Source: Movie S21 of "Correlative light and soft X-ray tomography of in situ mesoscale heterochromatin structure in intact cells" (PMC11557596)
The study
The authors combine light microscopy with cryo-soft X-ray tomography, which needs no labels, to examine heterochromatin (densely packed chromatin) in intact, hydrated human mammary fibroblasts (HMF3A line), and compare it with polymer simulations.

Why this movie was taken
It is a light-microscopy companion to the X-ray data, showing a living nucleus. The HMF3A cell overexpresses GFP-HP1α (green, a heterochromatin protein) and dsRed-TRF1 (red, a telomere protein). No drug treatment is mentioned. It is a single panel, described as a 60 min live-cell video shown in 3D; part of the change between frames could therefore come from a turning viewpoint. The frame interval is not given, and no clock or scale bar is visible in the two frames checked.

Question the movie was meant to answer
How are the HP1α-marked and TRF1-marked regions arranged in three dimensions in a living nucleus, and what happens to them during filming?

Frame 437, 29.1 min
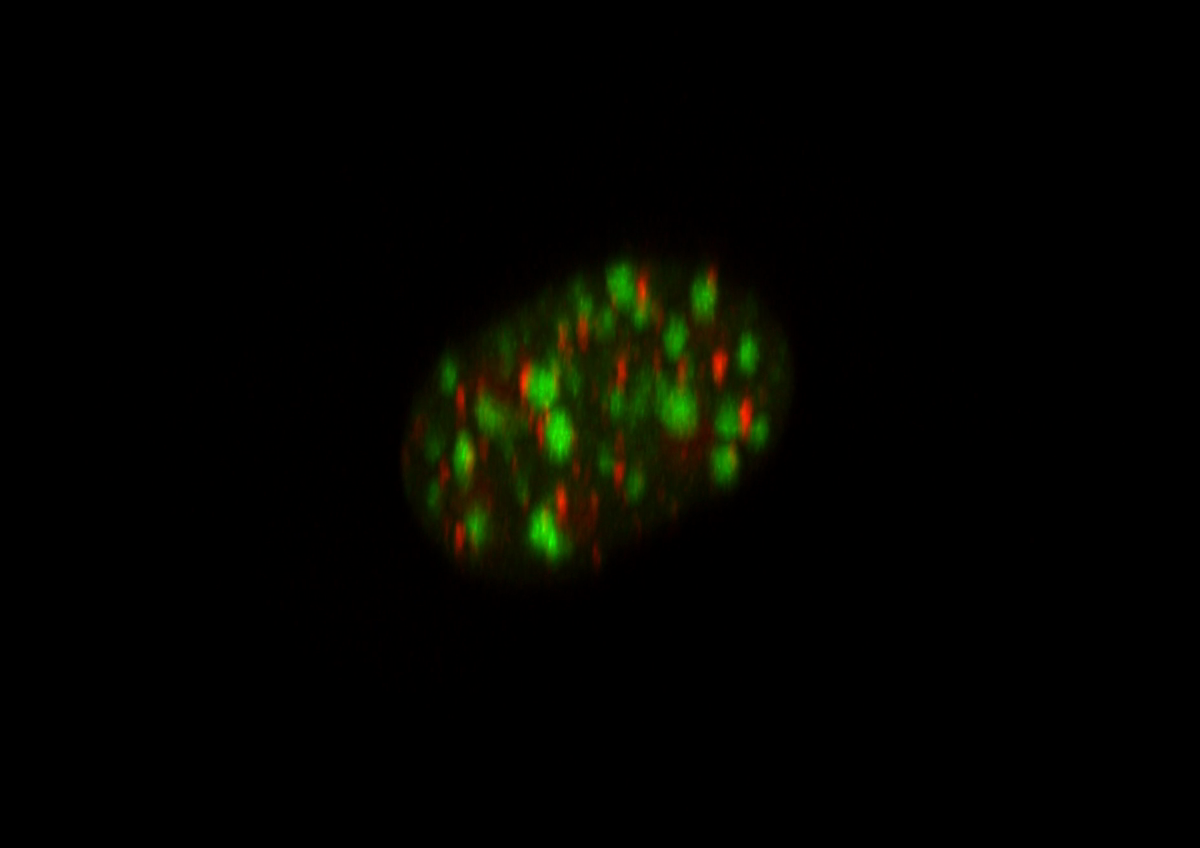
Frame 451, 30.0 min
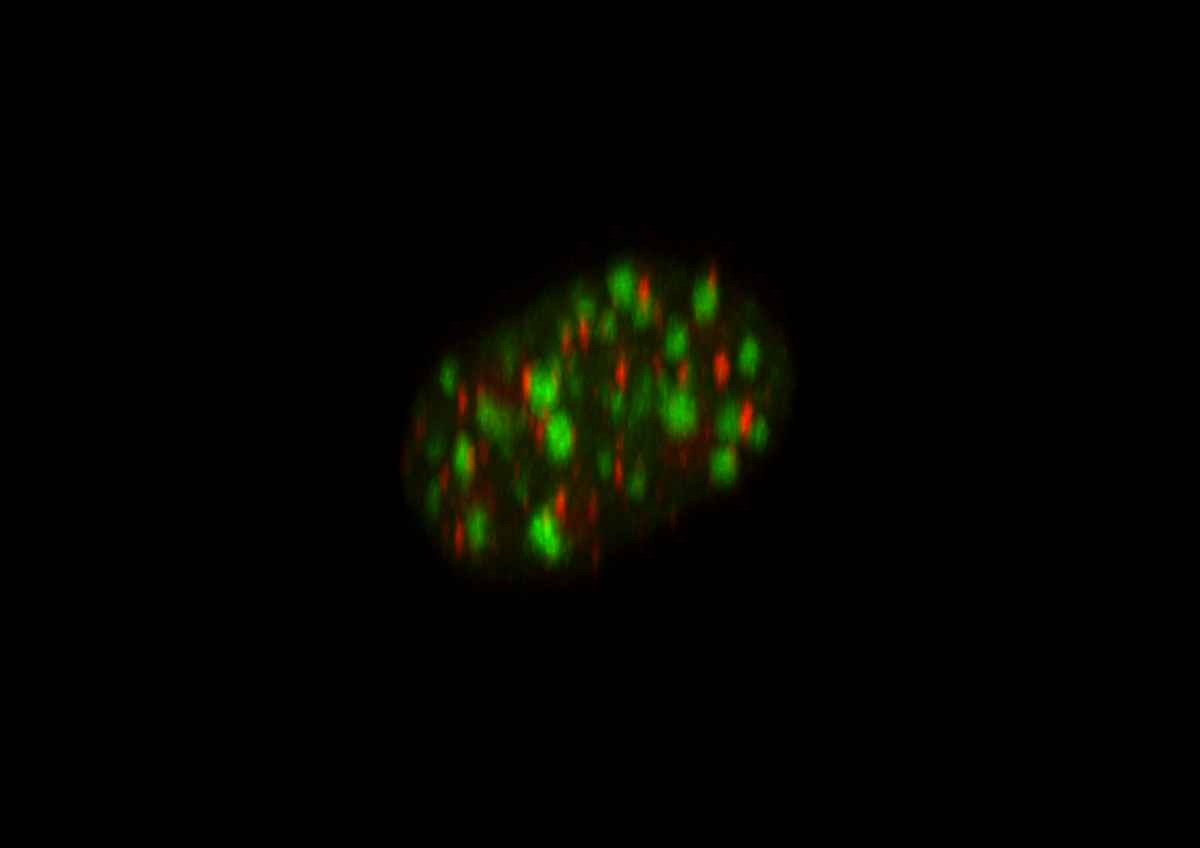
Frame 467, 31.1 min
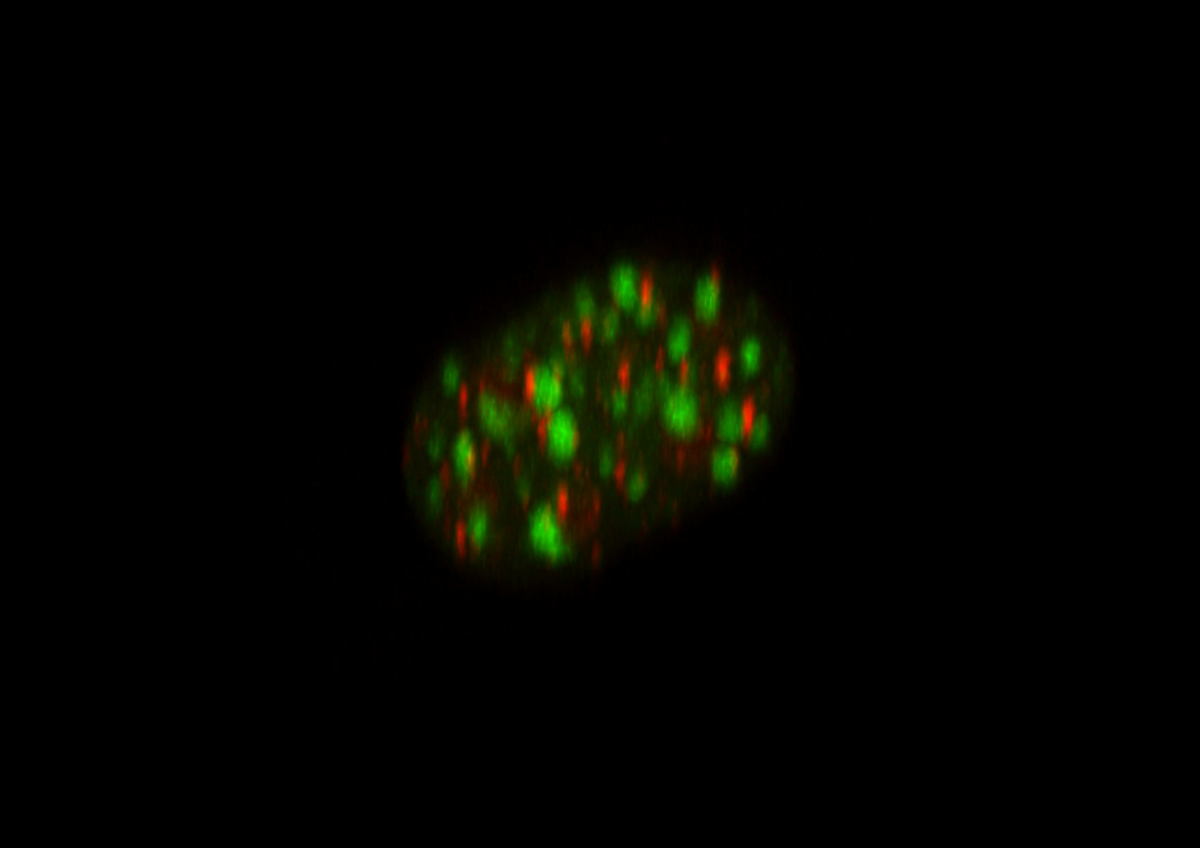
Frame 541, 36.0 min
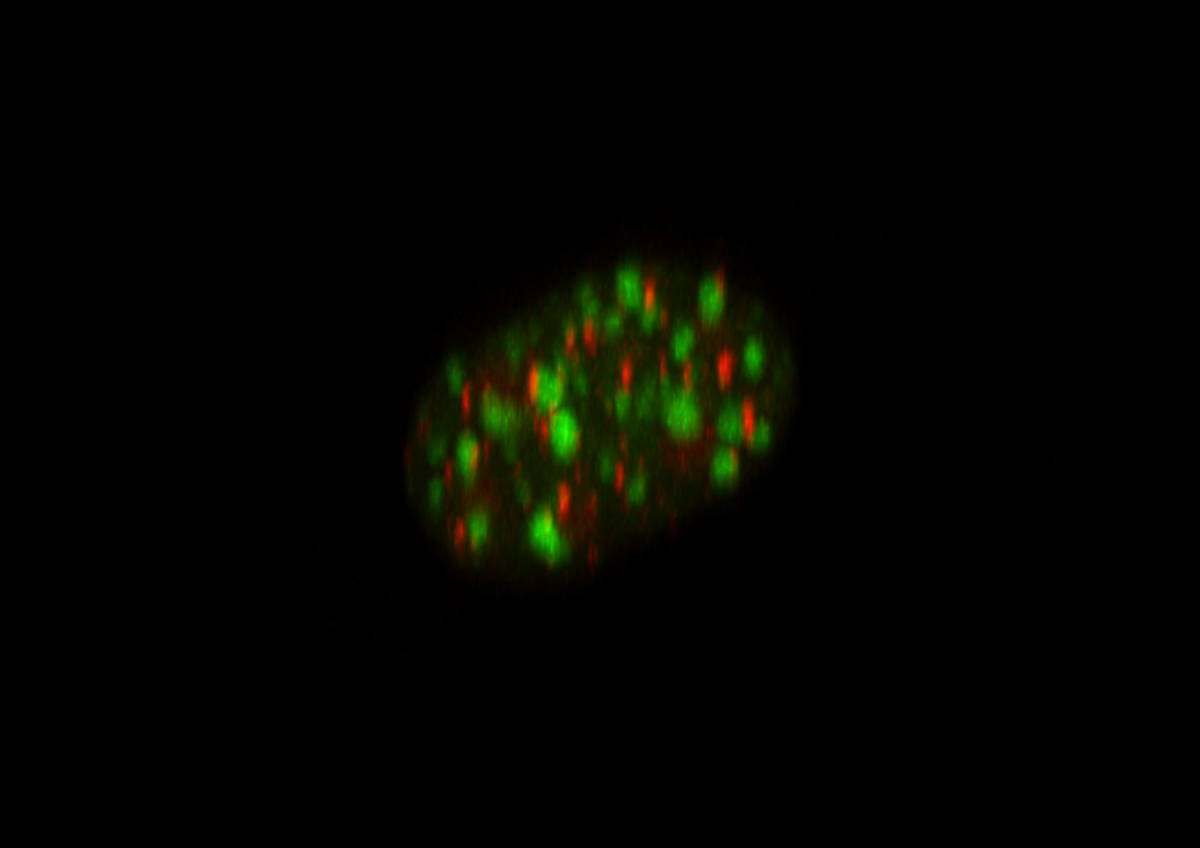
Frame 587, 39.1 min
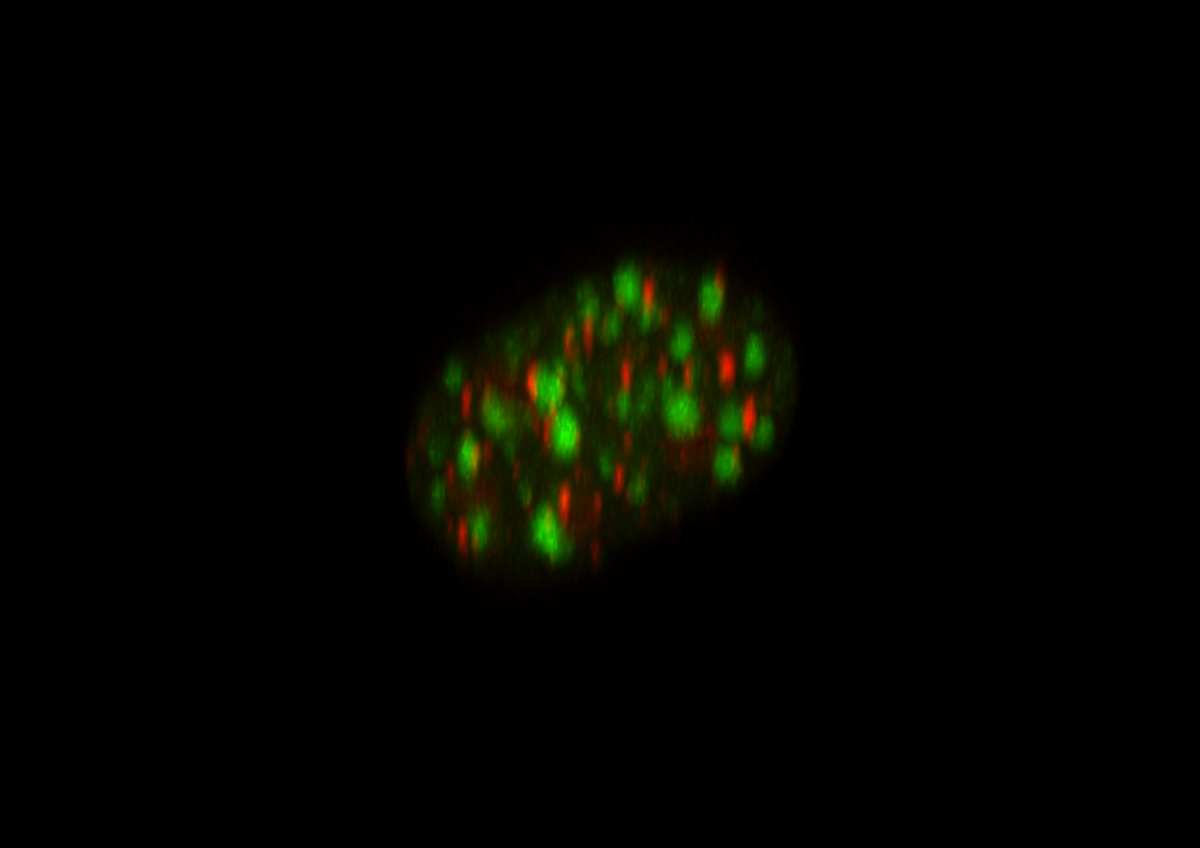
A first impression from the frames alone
One telomere travels to a neighbouring telomere and stays beside it. Seen: two TRF1 foci, stably about three focus widths apart until about 27 min, close in steps to about one focus width by 51-53 min and are still together at 60 min. The notes' face-on tracking gives this telomere more than twice the displacement of any of ten others once nuclear motion is removed. Known: interphase loci mostly jiggle in small territories, and telomeres in human fibroblasts are often clustered. Inference: this may be a clustering event caught as it forms, or a slow flow of the chromatin carrying one chromosome end. Contact is not established, because depth is blurred.

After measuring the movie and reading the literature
Two chromosome ends draw side by side
In one living human fibroblast nucleus, one chromosome end drifts about 0.4 µm until, seen from above, it lies beside another for the last nine minutes of filming, but estimates of height from a second view suggest that the gap in depth never closes, so touching is not shown.

Three needed tests could not be run: 3D tracking in raw volumes, a second nucleus, and calibration of the depth scale. What follows is one event, in one pair, in one nucleus, seen in two views of a single recording.

The first reader saw one telomere travel to another and stay beside it. The movement is real. The movie holds 61 time points about a minute apart, with a fixed viewpoint. Its companion film shows the same nucleus face-on and in step. There the gap between the two TRF1 foci shrinks from 20.5 to about 7 pixels, roughly 0.76 to 0.25 µm, mostly between minutes 27 and 51 (scale from Fig. S8B). The tilted film agrees, with one reversal near minutes 37-38.

These foci stand out. With shared nuclear motion removed, the traveller and its partner are the two largest movers of 22 foci face-on and of 32 in the tilted film, and their approach is the largest of 34 neighbouring face-on pairs. The partner moves too.

Whether they join is another matter. Sixteen matched foci tie the two views together and give relative depth. The depth gap grows from about 15 to 21 pixels instead of closing, and a second cue, how foci brighten or dim as the companion film loses focus, also places the pair apart, at 22 pixels, though each value is uncertain by about 6. With equal axes the 3D distance falls only from about 25 to 22 pixels, and 1 of 24 other neighbouring pairs approached more.

Several results go against the ordinary reading. If depth is stretched 2.5-fold, the 3D distance halves. The partner is a doublet, and its second member also approaches, to 0.4 µm or more; blending late in the film is likely. Random directions would bring these two so close in only 4% of cases, and their relative motion keeps growing while five of five control pairs rise less. These tests are post hoc.

I favour an unusually mobile telomere passing close to a neighbour (65%), with clustering possible (22%). Proximity is seen; contact, cause and mechanism are untested. The source paper uses TRF1 only as a static label in the passages and figures I opened. The nearest opened paper finds telomere clusters in fixed fibroblasts and cites live association and dissociation; uneven telomere motion is also known. What is left as new is one more example, with a depth estimate.

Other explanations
1) True clustering or capture, about 22%. For: both members converge and both doublet members approach horizontally; proximity lasts to the end of the film; random directions give this in 4%. Against: depth gap does not close by two cues; close for under 10 min; one event. Not excluded if z is strongly stretched or late foci blend.
2) Slow flow of chromatin carrying the telomere, about 5%. Against: 1 of 1 dim focus checked about 25 px away (S22 track 27) stays put (net below 2.1 px; distance to traveller 25 to 28 px). Only one focus was checked, and the HP1α domains were not tracked.
3) Light-induced damage response, about 5%, untested. dsRed is excited repeatedly; but in PMC5876328 DsRed-TRF1 is the control that does not recruit the damage-response proteins.
4) Artefact of rotation, drift or viewpoint, below 3%. Against: shared affine motion removed; two views agree. Focal drift in S22 is real (Spearman -0.80) but the tilted 3D projection, which does not depend on that slice, shows the approach too.

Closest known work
PMC6893014 (opened), nearest: fixed human Hs68 fibroblasts; 20-25% of telomere spots hold more than one telomere; it cites live studies (Molenaar 2003, Crabbe 2012; not opened) of telomeres associating and dissociating in U2OS, HeLa and primary human cells. Same kind of event; differs in being fixed itself.
PMC2585561 (opened): GFP-TRF1 in living cancer cells; telomeres in one nucleus move independently, very unevenly, as a constrained non-directional walk. Differs: 200 s, no pair event in the passages read.
PMC5876328 (opened): up to 15% of U2OS telomeres show non-confined, sometimes directional motion; oxidative damage raises it. Differs: ALT cancer cells, deliberate damage.
PMC4560783 (opened): constrained telomere subdiffusion, dependent on lamin A.
PMC10951912 (abstract only): telomere clustering varies over the cell cycle.
Left as new: one example, in HMF3A cells, of a slow lateral convergence with an estimate of depth.

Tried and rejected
Single-peak linking lost the pair after minute 49 in S22; replaced by two-Gaussian fits. Partner brightening in S22 read as movement to the traveller's depth: rejected, focal drift predicts a rise at least as large (log change 0.49 predicted, 0.34 seen). Depth of the doublet's second member from S22: inconclusive; it peaks near the traveller's depth but may be a blend, which goes against a firm no-contact claim. Near-linear relative MSD as proof of directed motion: rejected, one track picked after seeing it. Random-direction test as proof of attraction: rejected for the same reason. Searches for Molenaar 2003, Crabbe 2012 and PML-body dynamics did not return those papers.

